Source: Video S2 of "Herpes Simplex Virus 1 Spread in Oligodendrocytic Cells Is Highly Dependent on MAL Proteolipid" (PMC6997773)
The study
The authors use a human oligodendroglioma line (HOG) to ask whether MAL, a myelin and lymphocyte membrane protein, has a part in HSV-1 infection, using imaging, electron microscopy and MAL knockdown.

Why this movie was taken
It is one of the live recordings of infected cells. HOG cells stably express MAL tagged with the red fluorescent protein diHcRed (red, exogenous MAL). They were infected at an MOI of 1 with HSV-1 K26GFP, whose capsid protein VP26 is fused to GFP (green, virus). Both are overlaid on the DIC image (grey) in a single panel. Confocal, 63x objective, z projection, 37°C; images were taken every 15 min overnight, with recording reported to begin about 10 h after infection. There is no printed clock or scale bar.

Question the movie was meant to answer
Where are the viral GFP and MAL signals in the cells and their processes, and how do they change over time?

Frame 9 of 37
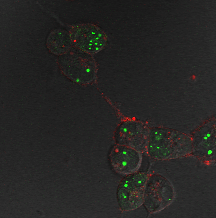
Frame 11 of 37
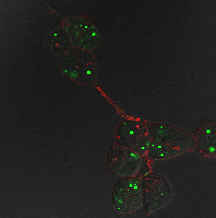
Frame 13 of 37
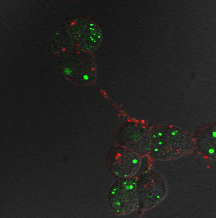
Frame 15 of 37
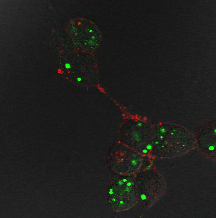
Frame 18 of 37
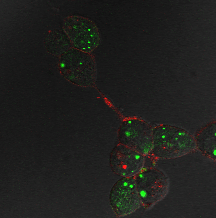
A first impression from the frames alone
The process passes from MAL-rich and VP26-poor to thin, beaded MAL with mixed specks. In frames 9 to 15 the shaft carries strong, nearly continuous MAL with almost no VP26. By frames 33 to 37 MAL is thin and broken into a few beads, and those beads contain VP26. Mixed signal therefore does not simply follow MAL amount, which argues against bleed-through. I infer that virus-bearing membrane may be retained while other MAL membrane leaves, or that the process is pearling as its cytoskeleton fails, with virus caught in the beads.

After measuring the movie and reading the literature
MAL-rich cell bridge gradually gains herpesvirus capsid specks
One thin bridge between herpes-infected oligodendrocyte-like cells first carries much MAL membrane and almost no virus, then over about six hours gains capsid specks while a large moving MAL swelling disappears, leaving small beads with both signals.

Cause is untested: there is no membrane, tubulin or glycoprotein marker, no uninfected movie and one frame per 15 minutes. What is seen, in one process, is a change of content. At frames 11-15 it carries MAL 4510 and VP26 194 (ratio 0.043); by 33-37 MAL is 1986, VP26 472 and the ratio 0.238. Over 22 usable frames the ratio rises steadily (Spearman 0.87), also away from the lower cell (0.80). Bleed-through fails: bright early MAL pixels average 1.4-1.9 VP26, similar late pixels 29.9. Co-positioning goes from chance (0.07) to 0.66.

The description needs correcting. Most of the MAL fall is the loss of one moving swelling, which steps back at frames 24-25 and is last seen at 30; the rest of the shaft thins modestly. Its exit falls in poorly focused frames 31-32, and delivery to the upper cell is only suggested.

A recheck changed my reading. VP26 rises in MAL-bright rows (9.1 to 48.8) but hardly in MAL-dim rows (6.4 to 9.7), so capsids join MAL-rich spots and do not arrive elsewhere first. Also, from 29-30 to 33-37 MAL halves without a rise in VP26. The first reader's retention idea is therefore possible for that last step (35%), though the earlier rise happened without MAL loss. Pearling remains possible for bead shape (25%).

In the other two movies, an S1 knob stays VP26-poor to frame 32, then becomes mixed at unchanged MAL, and loses VP26 again; the S3 process goes from below 0.1 to 0.33-2.33 (compressed). Against this, a faint S1 body between cells stays VP26-poor to the end, and three other bodies could not be judged. Including this process, 3 of 4 evaluable structures show late VP26 on earlier MAL; 2 of these 3 also lose MAL. I give late joining of capsids to MAL-rich sites 55%.

All seven figures and the video legends were checked. Fig 4 is this movie and shows the rich shaft and the mixed beads. The paper says colocalization was maintained throughout, which the early shaft does not show, but it reports MAL first and capsids later at cell poles. HSV-1 gathering gradually at protrusions is published. What is left is a measured order along one shaft: a modest refinement, and a caution against reading MAL and virus as one cargo from the start.

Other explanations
Rivals can overlap, so figures do not sum to one.
1. Retention of virus-bearing membrane while other MAL membrane leaves: 35% for the last step (30 to 33), 10% for the whole course. For: MAL roughly halves, VP26 stays. The swelling held 393 VP26 units at frame 30, so if it left with them others were kept or added. Against: VP26 rises earlier with no MAL loss (11-15 to 18-23). Exit fell in unfocused frames 31-32.
2. Pearling as the process fails, catching virus: 25% for bead shape. For: small discrete late beads, thin shaft, rounded cells, VP26 concentrated in MAL-bright rows. Against: a swelling and specks precede the beads; uneven spacing. The test needed, calibre or a membrane dye, could not be run; DIC variance was too noisy.
3. Bleed-through: under 2%; bright early MAL has almost no VP26.
4. Focus or slice change as main cause: 10%. For: dim frames listed above. Against: ratio and co-positioning sustained over five frames.
5. Free virions settled outside the process: 15%; not testable. Co-positioning with MAL beads is weak evidence against.
6. Whole-field VP26 rise only: 10%. Whole-field green is 2.43 by frame 15 and 1.8-2.74 afterwards at most, while the shaft ratio rises over fivefold; other MAL-rich pixels go from VP26 4.6 (9-15) to 7.7 (33-37). In S1 this rival is stronger.

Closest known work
Nearest: PMC6997773 (source, opened). Same: the movie, the mixed beads (Fig 4B) and, for cell poles, MAL first and capsids later (Fig 3). Left as new: the measured change of VP26 per MAL along one shaft, its early VP26-poor state, and the swelling's bidirectional movement and loss.
PMC10883806 (opened, passages): HSV-1 particles gather gradually at cell periphery, protrusions and contacts by preferential exocytosis; no MAL, no beads.
PMC3923881 (opened, passages): fixed HOG cells, partial HSV-1/MAL overlap in vesicles at process ends; no time course.
PMC8812851 (opened, 'varicosit' passages): envelope and capsid label in axonal varicosities and growth cones; neurons, fixed, no MAL.
PMC5923088 (opened, passages): virions in HOG microvesicles; no process dynamics.

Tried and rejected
Rejected: bleed-through; whole-field rise as sole cause here. Withdrawn: VP26 arriving outside the swelling, since MAL-dim rows stay flat; 'retention does not fit', since the last step has MAL loss without VP26 gain. MAL loss as a general requirement is not supported: constant in the S1 knob. First S3 trace left the process; redone with plotted paths. Could not judge: S1 upper-right process (in focus a few frames, mixed when first seen), main upper-left process (mainly 25-27, mixed), S3 upper-left process (box includes cell signal; MAL rises late, so no late MAL loss there). DIC calibre too noisy. A sentence in my first report giving a count of shaft pixels had no measurement behind it and is removed. Ten searches found no paper on this transition.

